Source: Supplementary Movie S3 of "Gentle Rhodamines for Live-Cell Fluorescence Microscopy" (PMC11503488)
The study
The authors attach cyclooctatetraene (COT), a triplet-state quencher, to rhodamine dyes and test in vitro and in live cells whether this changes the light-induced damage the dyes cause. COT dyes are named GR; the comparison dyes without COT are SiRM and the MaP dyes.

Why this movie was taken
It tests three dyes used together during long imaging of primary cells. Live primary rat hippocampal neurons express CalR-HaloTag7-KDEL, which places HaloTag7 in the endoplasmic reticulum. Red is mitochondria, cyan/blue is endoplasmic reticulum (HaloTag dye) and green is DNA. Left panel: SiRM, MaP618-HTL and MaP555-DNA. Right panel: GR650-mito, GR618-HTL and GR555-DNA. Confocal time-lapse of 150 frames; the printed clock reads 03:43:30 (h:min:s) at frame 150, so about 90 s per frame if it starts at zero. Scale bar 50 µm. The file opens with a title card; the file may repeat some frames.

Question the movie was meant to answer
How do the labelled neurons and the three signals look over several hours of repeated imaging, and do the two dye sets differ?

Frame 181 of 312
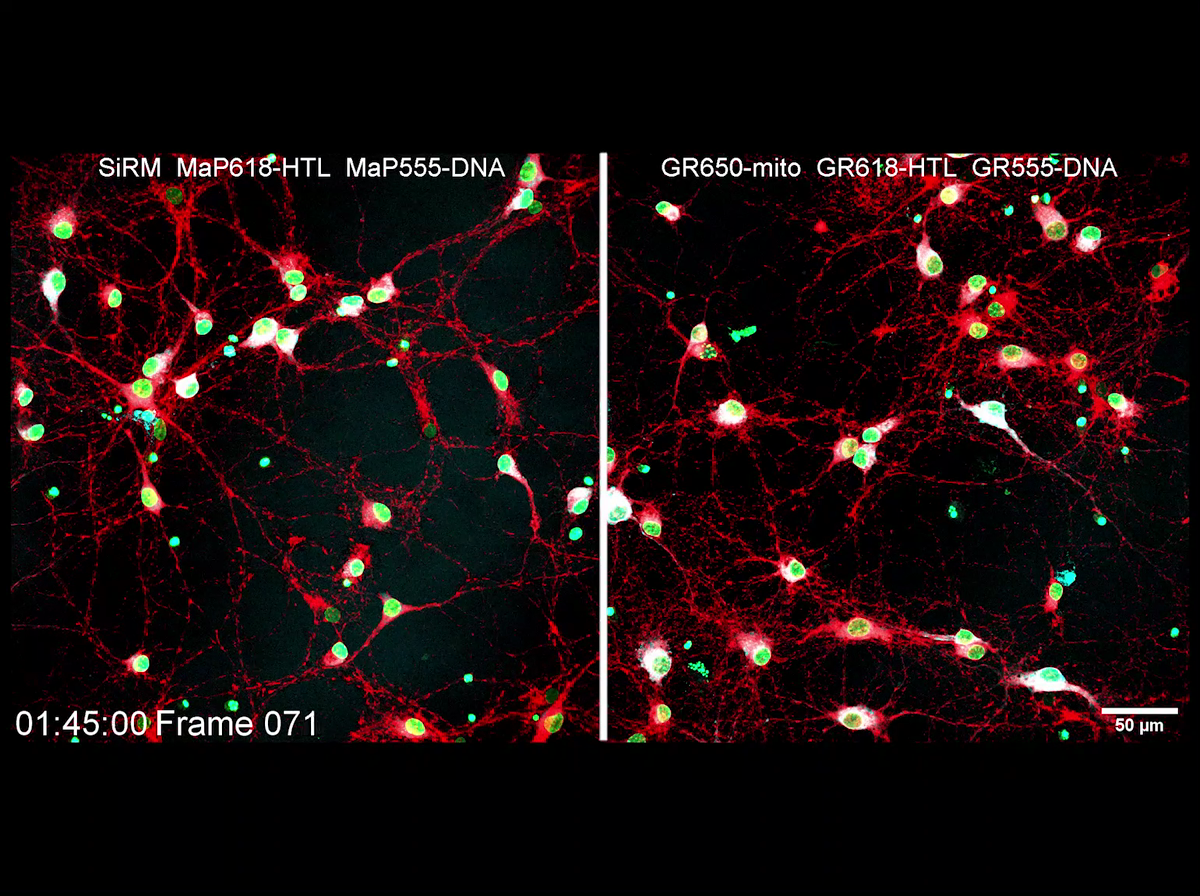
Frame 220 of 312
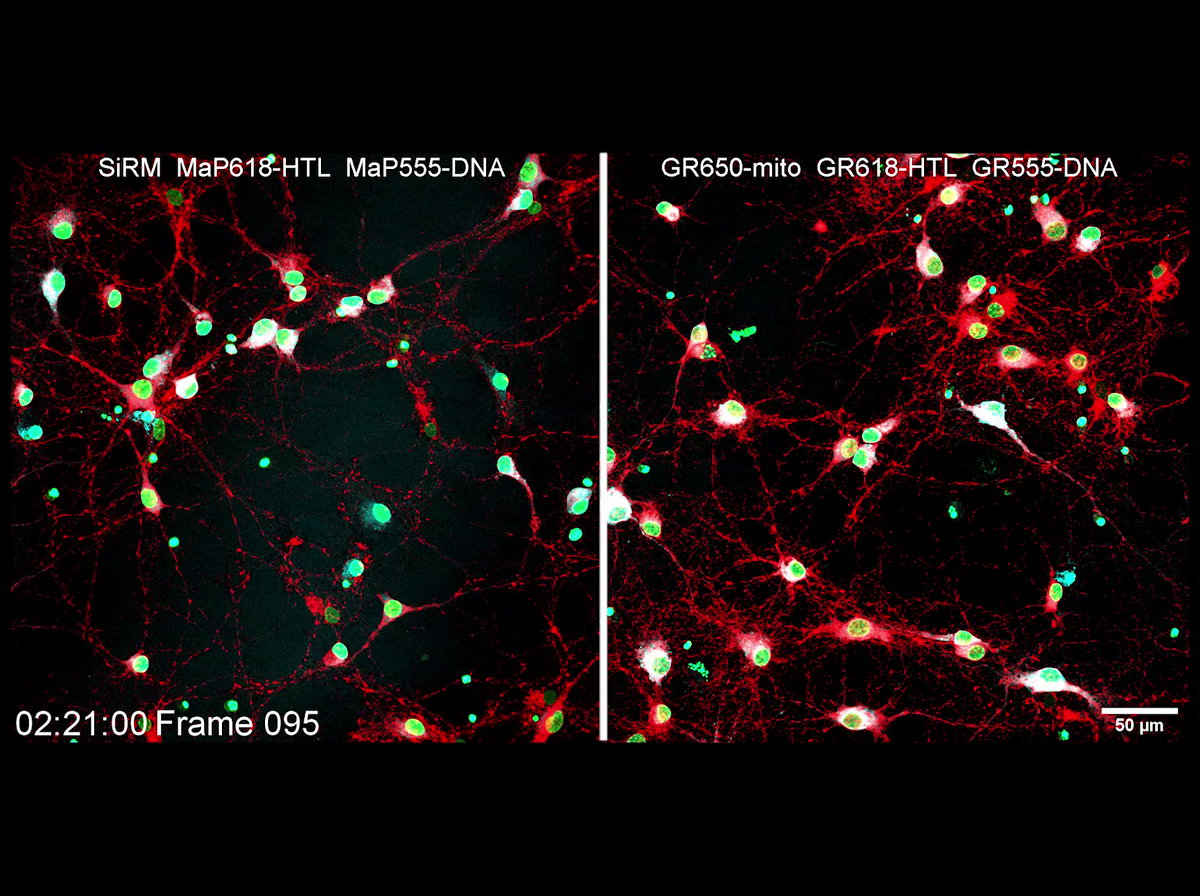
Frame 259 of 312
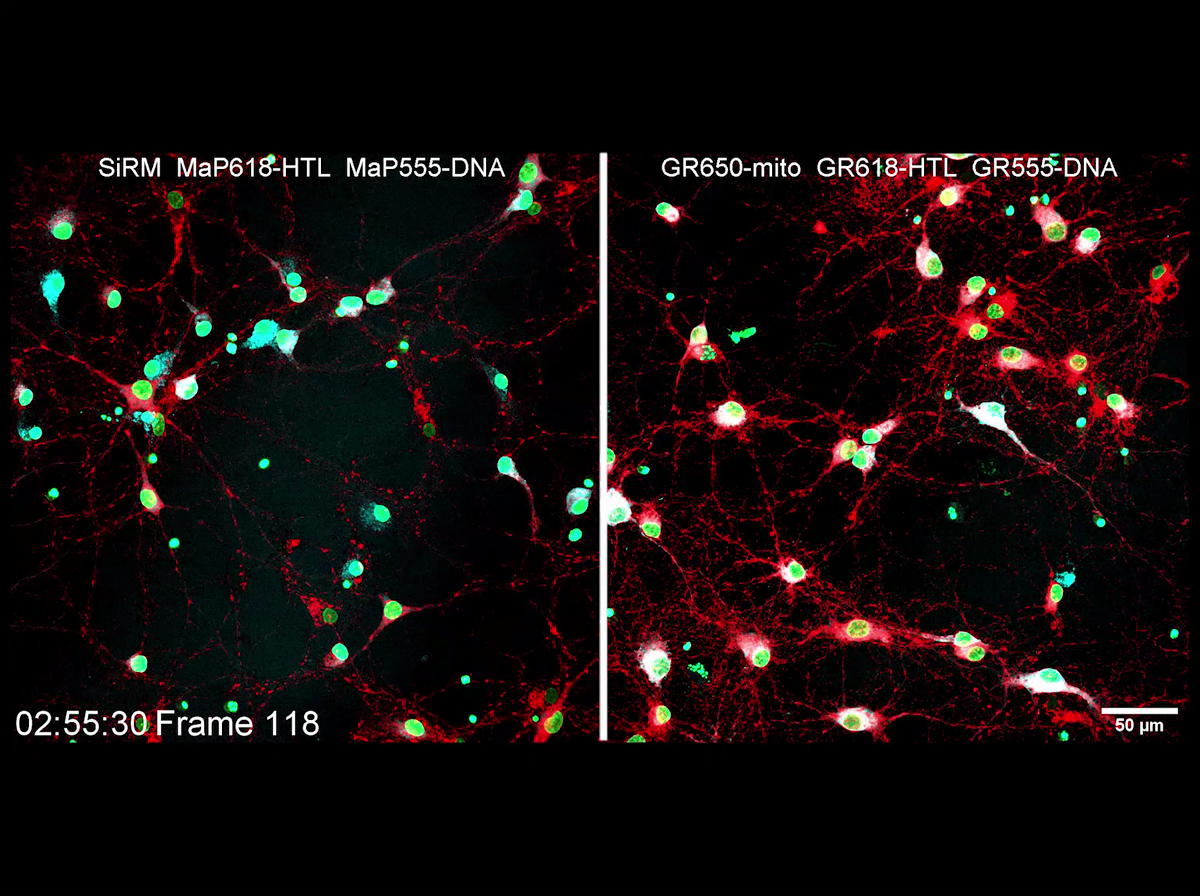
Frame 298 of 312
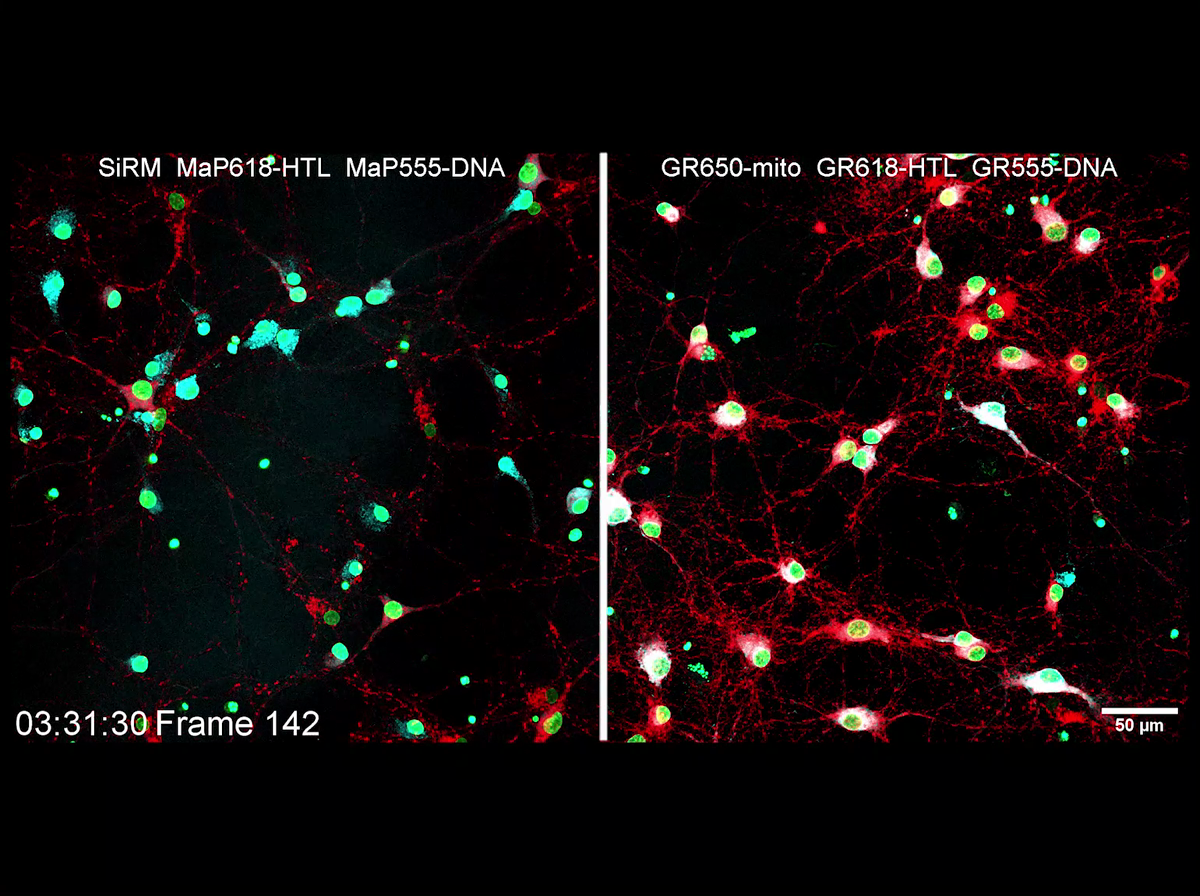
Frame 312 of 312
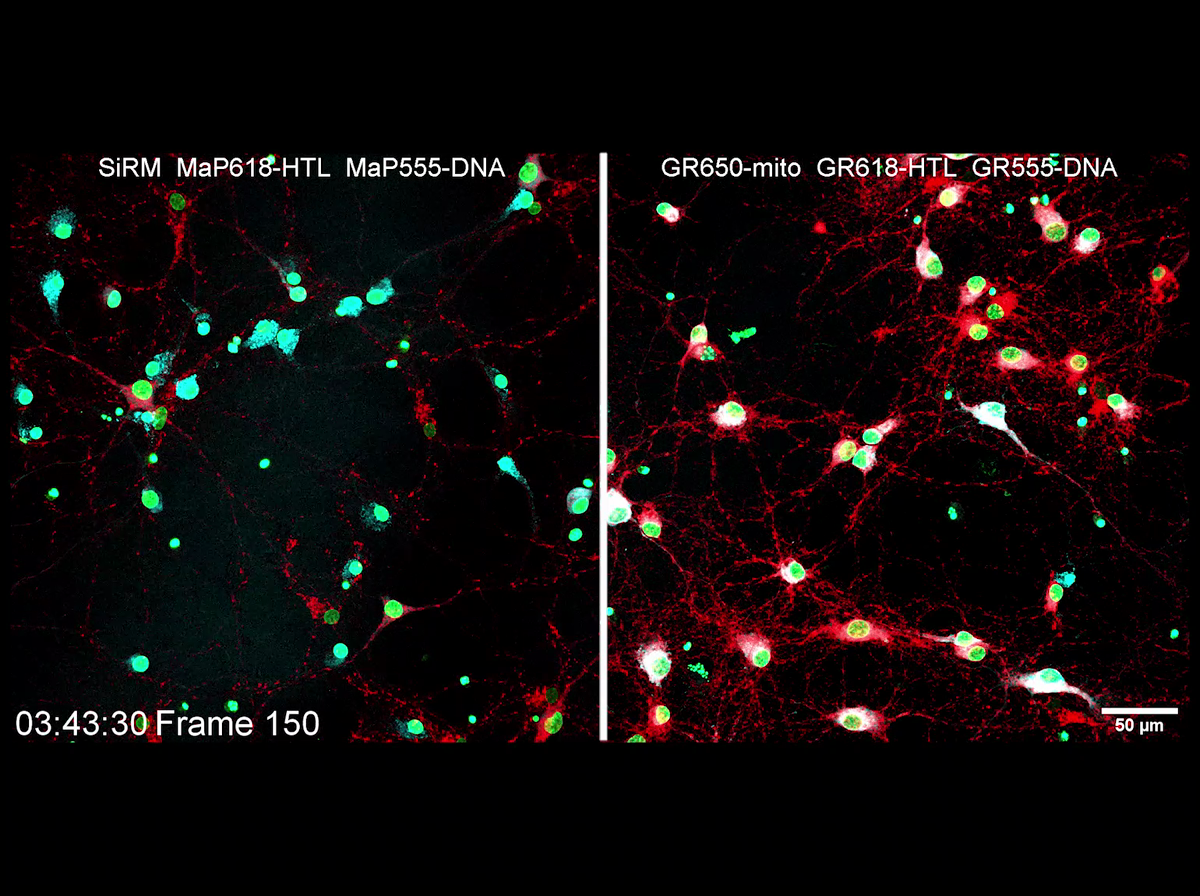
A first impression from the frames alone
Switch-like, staggered loss of somatic mitochondrial signal in SiRM neurons, not seen in GR neurons. Seen: SiRM somata lose mitochondrial signal one cell at a time, often within a few images, after well over an hour of apparent stability. GR somata stay full to the end. Known: retention of many cationic mitochondrial dyes depends on membrane potential. Inference: each neuron crosses its own threshold of oxidative damage (permeability transition or energy failure), because uniform bleaching would not strike neighbours at different times. The long latency means a short test could miss the toxicity. One field per set, with all three dyes changed together, limits attribution to COT.

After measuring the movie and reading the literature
Neurons lose mitochondrial dye one by one
During almost four hours of repeated imaging with conventional dyes, nerve cells first leaked mitochondrial stain slowly, and 13 of 23 then lost more than a fifth of the starting signal within minutes, at scattered times, while none of 27 cells with the gentler dyes did.

The cause cannot be tested in this material. No unlit control, single-dye swap, replicate field or potential-independent marker is shown. The following is about loss of dye in one field per dye set.

That loss is real and staggered. Of 23 traced SiRM somata, 13 dropped by more than a fifth of their starting signal within 4.5 minutes, at times from 109 to 191 minutes; none of 27 GR somata did, their largest fall being 4%. All 13 drops were more than five times steeper than the cell's own preceding decline. They are local: the falling soma goes to 0.37 of its value just before while other somata sit at 0.92. One touching pair half-lost signal 27 minutes apart, and the enlarged view shows the first turn cyan while its neighbour stays red. Focus and drift are stable.

Three measurements go against the first reader's wording. First, the cells were not stable: unclipped soma pixels had fallen to 0.84 by 90 minutes, and neurites declined at a similar pace. Second, drop sizes form a continuum, and only 1 of 23 cells completes its 80-to-20% loss in 3 minutes. Third, display clipping inflates the steps: in unclipped rim pixels only 4 of 23 exceed a fifth, although the times agree in all 13. Individual timing is therefore firmer than a switch.

The best-supported explanation is accumulating light damage that erodes retention until each neuron fails. SiRM makes about three times more singlet oxygen than GR650-mito and kills HeLa cells at a lower light dose. Which failure comes last is unknown: in photosensitised rat neurons, depolarisation was insensitive to the permeability-transition blocker, and membrane rupture or released glutamate remains possible. The authors say GR650-mito is not a fast potential reporter and both far-red dyes leak slowly, so stable GR signal does not prove stable potential. GR neurites also fell to about 0.86. Neither neighbour position nor HaloTag brightness explained timing, and very early rundown did not predict it.

Supplementary Fig. S25 already shows one SiRM neuron losing signal between 120 and 180 minutes, marked 'onset of mitochondrial leakage'. I found no per-cell timing in the text or figures read. Abrupt collapse at stochastic times is known for single neurons in glutamate (PMC9313431). What remains is a new case of that kind during dye imaging, with a practical lesson: one example cell or a short recording can understate damage. The other two movies have no mitochondrial channel.

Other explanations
1. Bleaching alone as cause of steps: <3%. Steps are local, and the two mitochondrial dyes bleach similarly in the source's tests. It may add to the smooth decline.
2. Focus, drift, splicing or display: <3% as cause of steps. Drift under 3 px; green sharpness 23.3 to 22.8 in SiRM. Display clipping does distort size and latency: unclipped pixels give 4/23, not 13/23, above 0.2.
3. Plasma membrane failure first: ~15%. Not testable; ER dye on a retained protein does not exclude it.
4. Cell-to-cell spread, for example glutamate: ~15% as contributor. Nearest-neighbour times were no closer than chance (41 vs 33 min, p 0.93; 23 cells, low power). A diffusible signal is not excluded.
5. Culture health or dark toxicity: ~15%. One field each, no unlit control.
6. HaloTag dye load sets timing: not supported, rho 0.04, p 0.86 over 23 cells; step cells alone rho 0.50, p 0.08 in the direction of brighter cells failing later. Clipped display weakens this test.

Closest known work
Nearest: PMC9313431 (opened, passages), rat cortical neurons in glutamate: single-soma TMRM traces show abrupt mitochondrial depolarisation at stochastic times, with calcium deregulation. Same: staggered single-neuron collapse. Differs: trigger and dye. Left as new: the same pattern during ordinary dye imaging, after a slow shared rundown, in 13/23 cells of one field.
PMC5808065 (opened, passages): light plus radachlorin lowers mitochondrial potential in rat neurons and astrocytes, insensitive to the pore blocker and reduced by PARP inhibition. Same kind of damage; short exposure; no late staggered steps in passages read.
PMC8161535 (opened, passages): COT-cyanine dyes reduce mitochondrial phototoxicity; no neuronal single-cell timing in passages read.
PMC3950152 and PMC9146742 (openings only): all-or-nothing depolarisation in liver; stochastic pore model for TMRM photon stress.

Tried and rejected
- Early rundown predicting collapse: loss over 20-60 min does not (rho -0.09, p 0.70); 30-80 min is weak (unclipped rho -0.37, p 0.08; step cells -0.36, p 0.23); 30-95 min does (unclipped -0.47, p 0.02), but that window nears the first collapses. My earlier use of the 95-min level was too strong.
- Spatial clustering of collapse: none.
- HaloTag brightness predicting loss: none overall.
- Neurites failing before somata: not seen once clipped pixels are excluded (0.54 vs 0.52 at 150 min).
- ER break-up at the step: not gross; texture +5-8%, ring intensity 94 to 90 (p 0.09), nuclear blue 147 to 162 (p 0.0005), cause unknown.
- DNA channel: nuclear green saturated, unreadable.
- Focus loss: rejected.

